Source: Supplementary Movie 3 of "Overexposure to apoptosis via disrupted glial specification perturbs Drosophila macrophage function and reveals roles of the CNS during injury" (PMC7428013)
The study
The authors use living Drosophila embryos, with and without the glial transcription factor Repo, to study how macrophages deal with dying cells, migrate and respond to laser wounds. They also image calcium signalling after wounding.

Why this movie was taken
To view one wounded embryo at several depths. It is a stage 15 control embryo, laser-wounded on the ventral side, with the cytoplasmic calcium sensor GCaMP6M expressed ubiquitously (da-GAL4; greyscale, brighter when calcium is higher). Spinning disk maximum projections, in four panels labelled by depth from the surface: top left 0-30 µm (whole stack); bottom left 0-5 µm (superficial/epithelial); top right 10-20 µm (superficial, ventral half of the ventral nerve cord); bottom right 20-30 µm (deeper, dorsal half of the nerve cord). The embryo lies diagonally. The first frame is labelled pre-wound; the last reads 5.00 min after wounding. Drawn on the last frame: dashed ellipse, epithelial wound edge at 5 min; solid circle, physical damage in deeper regions. Scale bars 20 µm.

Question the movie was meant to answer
Does the calcium signal change after a laser wound, and if so when, where and at which depths?

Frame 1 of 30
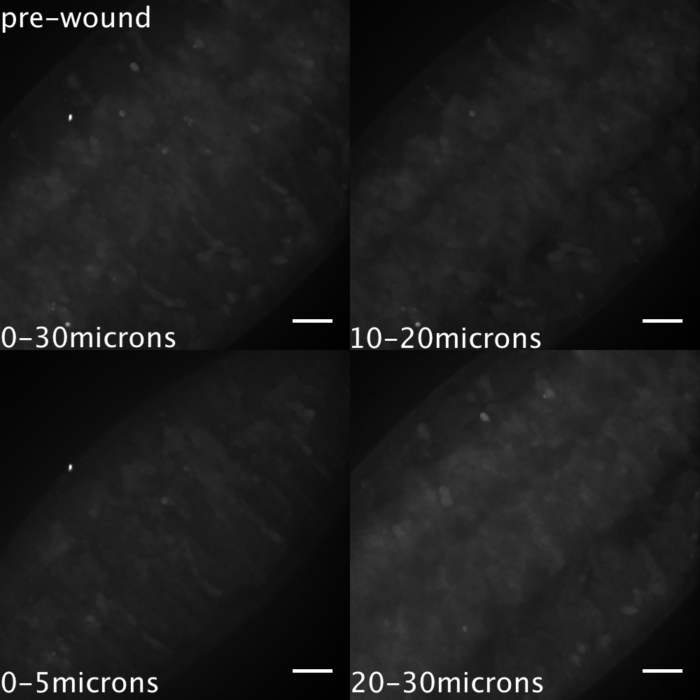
The embryo is at rest, with low cytoplasmic calcium in its epidermis and in the nerve cord beneath. Its ventral side is layered: a single sheet of epidermal cells covers the body, and the ventral nerve cord, packed with neurons and glia, lies under it. In embryos of this age, macrophages also patrol between the two. Cells normally keep cytosolic calcium near 100 nM by pumping it out across the plasma membrane or into the ER. GCaMP6M, expressed in all of them, fluoresces more strongly when calcium binds its calmodulin domain.

The frame fits that resting state: every depth is dim, with no focus or gradient of high calcium. Faint streaks cross the body axis in the superficial layer, probably because ventral epidermal cells are elongated that way (PMC3629559). A few rounded cells are brighter, perhaps from transient calcium activity or more sensor; one frame cannot tell. The slightly brighter deep tissue may likewise reflect cell density or sensor level rather than higher calcium.

The laser will test how each layer responds to damage. In other fly epithelia, calcium floods in through laser-torn membranes and passes to neighbours through gap junctions (PMC8476025). In stage 15 ventral epidermis it is thought to activate the oxidase DUOX, whose hydrogen peroxide helps recruit macrophages (PMC3629559). Separating depths asks whether nerve cord cells respond too, or only the epidermis.

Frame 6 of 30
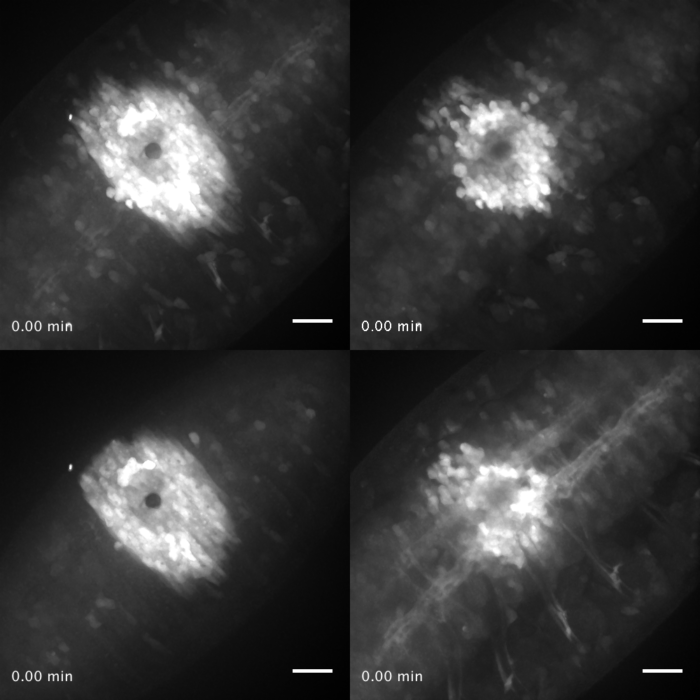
Wounding has already driven cytoplasmic calcium up at every depth by the first post-wound stack (0.00 min). In earlier ventral wounds the calcium wave moved at about 7 µm/s (PMC3629559), fast enough to escape this sampling. Epidermal cells light up in a sharply bounded ellipse about 80-90 µm long across the body axis. At its centre is a dark, round hole about 8 µm wide, probably a gas bubble left by laser cavitation. Calcium probably enters torn cells and passes to intact neighbours through gap junctions; ventral epidermal cells are elongated in that direction, which stretches such waves into ellipses (PMC3629559).

Below, rounded nerve cord cells, presumably neurons and glia, form a separate, more ragged cluster around a dimmer core. Their distinct outlines argue against mere glow from the epidermis. Cells farther along the cord also brighten slightly, although scattered light adds to this.

Deepest, the longitudinal axon tracts and lateral nerves brighten far beyond the cluster. Depolarisation opening voltage-gated calcium channels along axons could explain this reach, though the nerves' glia may contribute. Most distant epidermis stays near rest.

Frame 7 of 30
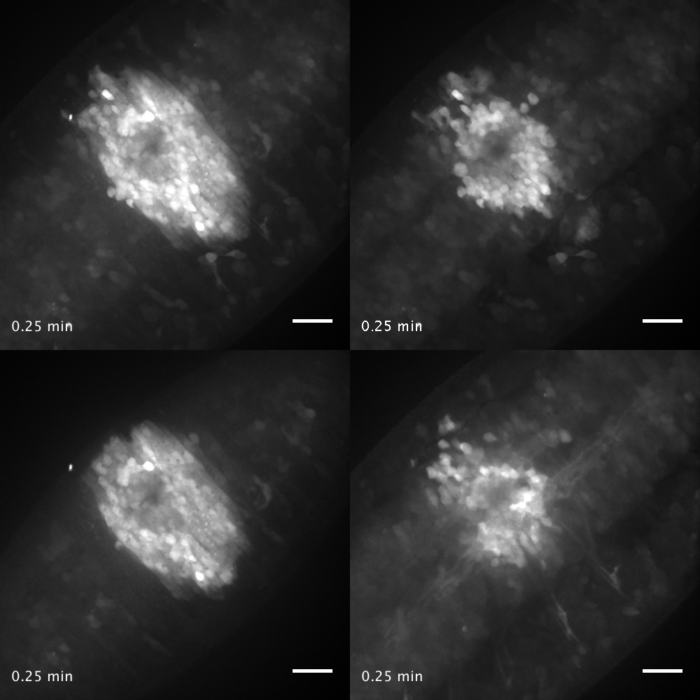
Calcium is already falling from its first peak, at different rates in different tissues. The longitudinal axon tracts lose about 60% of their rise within 15 s, and the lateral nerves fade too. This fits brief depolarisation followed by rapid calcium clearance and favours a transient signal in these processes. The nerve cord cell bodies around the damage lose only about a fifth and stay bright, probably because torn or stressed membranes keep leaking calcium. Cells inside the epidermal patch also dim, so pumping into the ER and out of the cells may be starting to outpace entry.

At the patch border the response is still moving. New epidermal cells carry it about 5 µm farther toward the flank away from the wound, while a corner on the nearer flank fades. Cells within the patch keep their places to within about 1 µm, so the sheet is not sliding: calcium rises in some cells as it falls in others. On the nearer flank, a small group also begins to brighten in the 10-20 µm slice.

The crisp round hole has vanished, leaving a diffuse dim core, as expected of a short-lived bubble. The damaged centre itself persists.

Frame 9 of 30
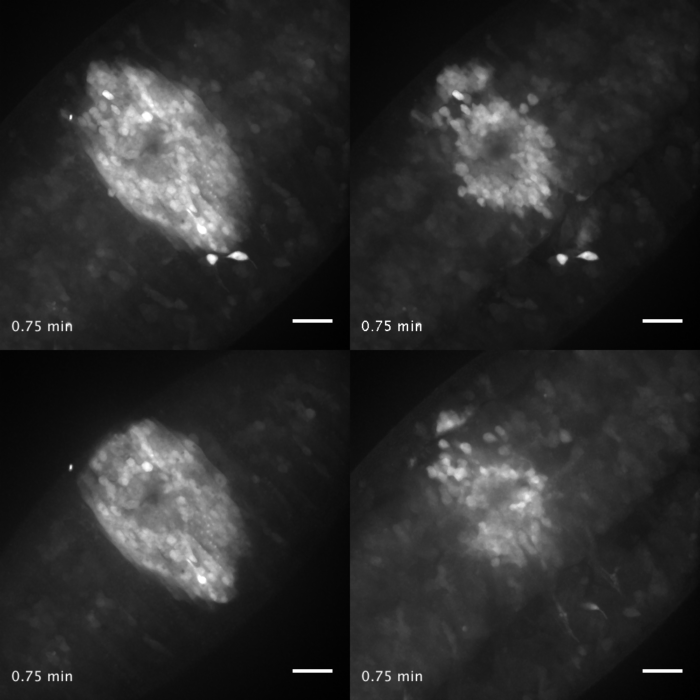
The responding tissues keep different timing. Calcium in the longitudinal axon tracts is down to about an eighth of its first rise, and only thin remnants of the lateral nerves stay bright, so that signal was brief. In an embryo of the same study with GCaMP only in neurons, nerves fade at a similar pace, which supports an axonal source. The nerve cord cells lose about another fifth within an almost unchanged cluster, much like cells in the middle of the epidermal patch. They are clearing calcium but do not pass it on widely.

At the epidermal border, the response still gains ground at both ends: about 7 µm toward the opposite flank, but only about 2 µm on the nearer one. Bright landmarks inside it barely move, so calcium is spreading into new cells while earlier ones recover. The group at the nearer flank brightens further at 10-20 µm and appears at 20-30 µm, perhaps epidermis curving downward.

Beside the cord on the opposite flank, two spindle-shaped cells with fine processes brighten steadily after the first peak, while their processes dim. They are probably peripheral neurons or glia responding late, through delayed excitation or internal calcium release; their shape alone cannot identify them.

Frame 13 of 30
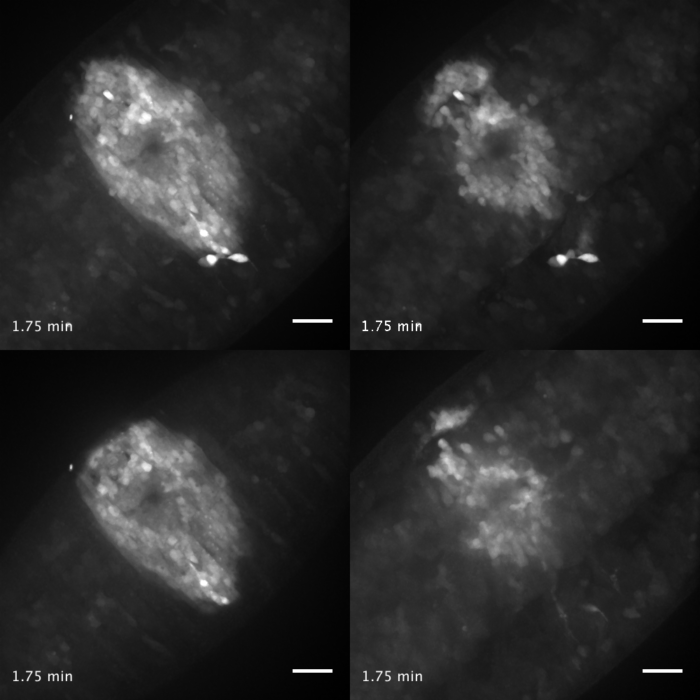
Calcium spread in the epidermis has nearly stopped: over this minute a few more cells join at both ends of the patch, moving each border only 2-3 µm. At the nearer flank their signal closes a notch in the patch edge, and the flank group grows in the 10-20 µm slice and, more modestly, at 20-30 µm. That supports epidermis curving downward, although deeper body-wall cells could contribute. Elsewhere the boundary holds, probably because the spreading signal falls below the level needed to trigger release in the next cells; in earlier embryonic wounds the response weakened row by row to such a limit (PMC3629559). Inside it, calcium declines unevenly, leaving bright cells beside dimmer ones.

The nerve cord cluster also loses about a fifth of its signal without enlarging, and its dark core persists, so damage there still recruits few new cells.

On the opposite flank, the paired spindle-shaped cells stay bright while dimmer cells beside and between them, and small cells at the patch tip, brighten. This could reflect local coupling or independent delayed responses; their identity remains uncertain.

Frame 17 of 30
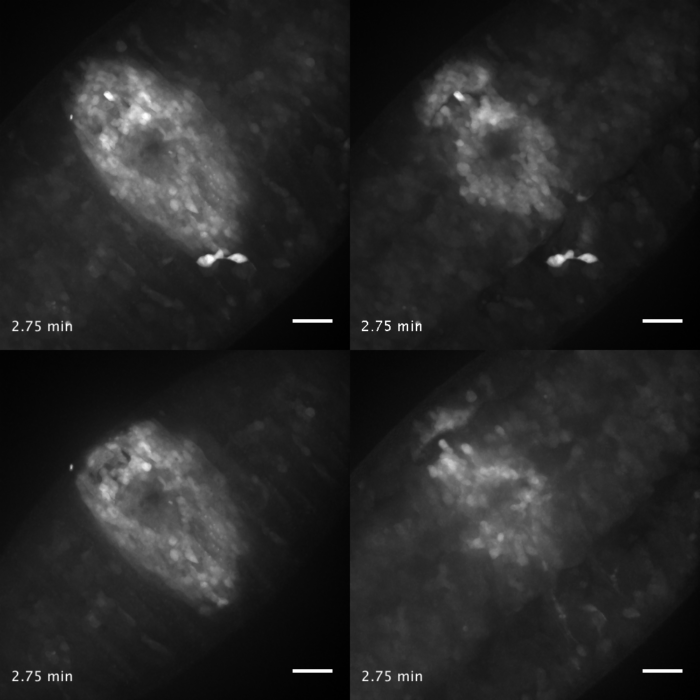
Recovery now outweighs recruitment in the epidermis: the responding area keeps nearly the same outline while most cells inside it dim over this minute, by about a fifth. Even the nearer flank has stopped expanding, and its deeper group loses about a third of its signal at both 10-20 and 20-30 µm. Pumps are probably restoring calcium as entry and internal release weaken, though bleaching may add a little to the loss.

The dim epidermal centre widens and stands out more. Cells there may be recovering, or leaking sensor and pulling apart as the wound opens; calcium signal alone cannot decide. Below it, the nerve cord cluster dims by nearly the same fraction around a stable core, so its cells are not clearly slower to recover.

Beside the cord on the opposite flank, one cell between the original pair and another beside the innermost brighten until about 2.50 min, making a row of four bright cells, while small bright cells at the patch tip fade. This sequential, sustained response suggests local coupling or a shared stimulus, separate from the epidermal decline. Near the flank group, one isolated deep cell flashes at 2.50 min and is back to rest within 30 s, so brief calcium spikes also occur in single cells.

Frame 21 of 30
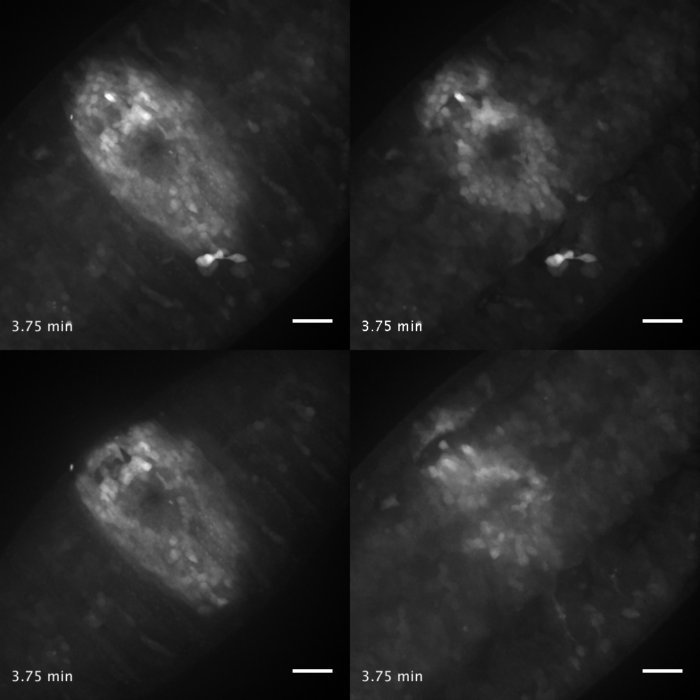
The epidermis keeps recovering within a fixed border: most of its cells dim further over this minute, and no new ones join at the edge. Calcium falls unevenly. Dark patches deepen among brighter cells at the nearer flank, and the dim centre stands out more. These cells may have restored low calcium sooner, or the tissue may be losing sensor or pulling apart there.

Beneath, the nerve cord cells fade around the same dark core at almost the epidermal rate, each losing about 15% over the minute. The deeper elevation therefore stays local but recovers no more slowly. The last thin lateral nerve branches remain faintly visible and hardly change.

On the opposite flank, the outermost of the four bright cells loses more than half its signal, while a fainter cell brightens below it and another below the innermost pair. These later, weaker responses add to the case for local coupling or a shared stimulus; calcium or IP3 passing through gap junctions is one possible route. Another isolated cell, well away from the wound, brightens at the end, perhaps through spontaneous activity or by moving into the imaged slice.

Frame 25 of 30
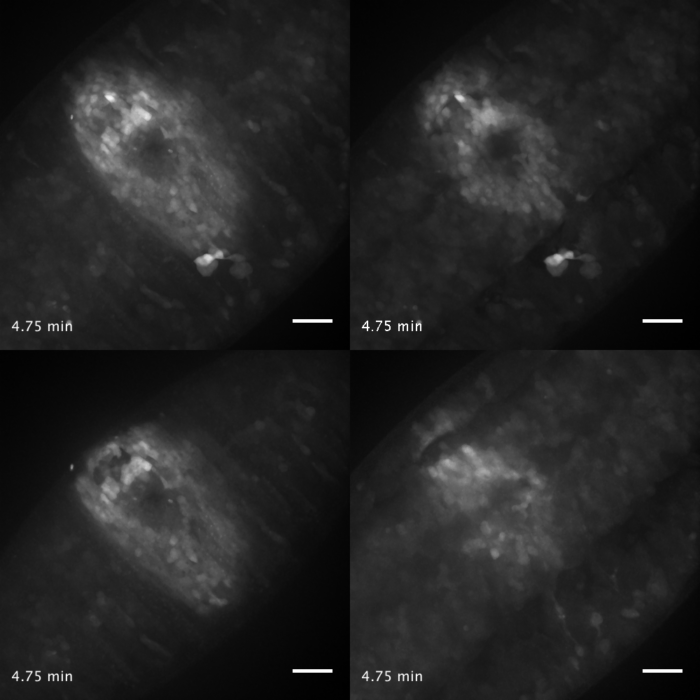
Calcium recovery in the epidermis continues at about the same pace, again without new cells joining at the border. The highest signal lies in a clump between the dim centre and the nearer flank, while the dark patches beside it grow more distinct. The clump shows at the same place at 10-20 and, more diffusely, 20-30 µm, so it is probably not simply epidermis recovering slowly; damaged remnants or deeper cells exposed by the wound would fit. The centre also gains a crisper rim and holds only a few bright specks. That favours lost or separating cells over simple recovery, although the rim could still mark neighbours that clear calcium at different rates.

The nerve cord cells fade at a similar rate around their unchanged core. Their elevated calcium outlasts the axon response by minutes, probably through continued leak or weak clearance. The flank group beside them dims more.

On the opposite flank, the outermost bright cell falls almost to its faint neighbour's level, while the other three stay bright and the cell below the innermost pair brightens. Calcium therefore rises and falls at separate times in each cell, even if they share a trigger. The isolated cell noted earlier dimmed within 15 s, which suggests a brief transient, though movement out of the slice remains possible.

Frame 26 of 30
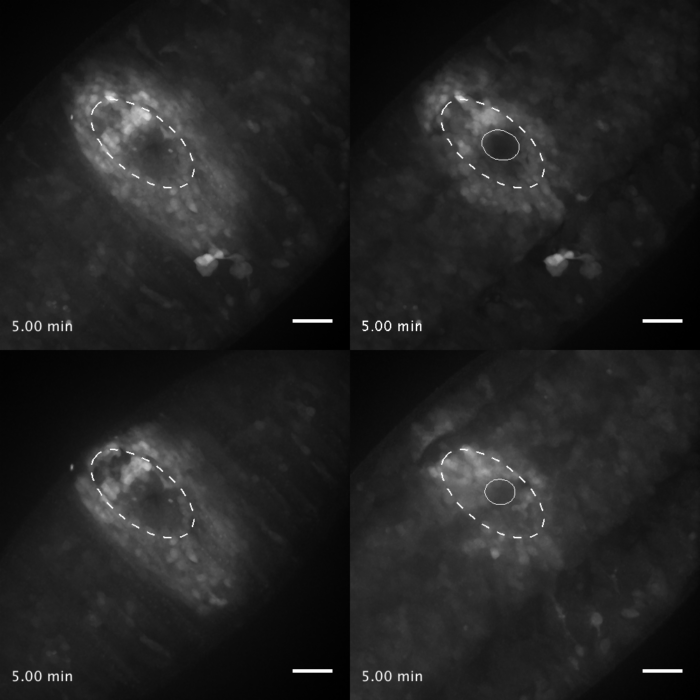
At five minutes calcium is still raised well beyond the physical injury, so intact cells as well as damaged ones are responding. The epidermal patch reaches about 40 µm past the marked wound edge toward the opposite flank, but only a few micrometres past it on the nearer one. Forty micrometres matches the usual reach of calcium waves around such wounds (PMC3629559). The nerve cord cluster likewise surrounds a damaged core only about 12-20 µm wide. Both fit a signal relayed from torn cells to intact neighbours, though stressed nerve cord cells could also be leaking calcium individually.

The wound edge, about 60 by 30 µm, encloses the dim centre and the dark patches, which supports lost or separated epidermis there rather than recovery. It also encloses much of the bright clump beside the centre, in keeping with damaged remnants or deeper cells showing through the gap.

The patterns otherwise hold, with three bright cells on the opposite flank still elevated. Signal at 0-5 and 20-30 µm changes only slightly. The sharper dimming at 10-20 µm and in the whole stack includes the space outside the embryo, so it is mostly a display change rather than a calcium response.

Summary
Cells keep cytoplasmic calcium low with pumps, so torn membranes or opened channels can raise it within seconds. Before wounding, calcium was low at every depth. By 0.00 min it had risen in a sharply bounded epidermal patch, in a ragged nerve cord cluster and along the axon tracts and lateral nerves. Calcium probably entered damaged cells and passed to intact epidermal neighbours through gap junctions. In earlier ventral wounds the epidermal wave needed Innexin 2 to spread fully (PMC3629559); this movie does not test that route.

The tissues then followed different courses. The axon tracts were nearly at rest by 0.75 min. The epidermal response kept gaining cells until about 1.75 min, mostly toward the opposite flank, with a smaller gain on the nearer one, then faded within a stable border as clearance probably outpaced entry and release. The nerve cord cluster never enlarged around its damaged core. It lost calcium signal sooner than the whole epidermal patch, where new cells were still joining, and later at a similar pace. A few cells beside the cord brightened late and in sequence. At 5.00 min both tissues kept about 40% of their 0.25 min signal, while the epidermal centre had probably lost or separated cells.

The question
Yes: calcium rises after wounding at all imaged depths. Comparing frame 1 with frames 6 and 7 shows this clearly. Around the wound the rise is widest in the superficial epidermis; it surrounds the damage in both halves of the nerve cord and briefly extends along deep axon tracts. Frames 7, 9 and 13 show fast decline in axons, slower decline in nerve cord cells and continued epidermal recruitment. Frame 26 shows signal beyond the marked wound edge and the deeper damage, still above pre-wound levels.

The timing is answered only partly. The first post-wound stack already shows the response, so its onset and initial spread are missed. Recovery is unfinished at 5.00 min; earlier wounds took about 14 min (PMC3629559). This is one embryo without a calcium-insensitive reference. Nerve cord far from the wound ends within about 5% of its pre-wound level, so bleaching is probably small, but sensor loss near the wound may contribute to dimming.

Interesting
1. Axon tracts and lateral nerves brightened far from the damage, then mostly faded within 0.75 min. Nerves fade as quickly in the study's embryo with neuron-specific GCaMP, so neurons are the likely source. Injury-evoked depolarisation could be the cause; axon injury opens voltage-gated calcium channels in other animals (PMC11379402). Faster imaging and blocked sodium or calcium channels would test it.

2. Two spindle-shaped cells beside the cord on the opposite flank brightened after the first peak. Two neighbours joined by about 2.50 min, and the outermost cell faded by 5.00 min while the other three stayed bright. In the study's neuron-specific embryo, some cell bodies beside a nerve also brighten over two minutes and stay bright; in its glia-specific embryo some cells at the side of the cord peak at about one minute and fade. Peripheral neurons fit slightly better, but identity and coupling remain open. Cell-type markers and innexin knockdown would help.

3. Epidermal calcium kept recruiting cells for over a minute while the nerve cord cluster stayed local, although both later declined alike. The epidermis may relay the signal, while cord cells leak individually. In the study's other embryos, neurons ringing the wound also keep raised calcium to 5 min, whereas glia near the midline return to their starting level by about 1 min, so the lasting cord signal may be mainly neuronal. I am fairly confident of the contrast in spread, less of its cause. Layer-specific GCaMP with a membrane-integrity dye, and gap-junction or IP3-receptor knockdown in each tissue, would separate these.

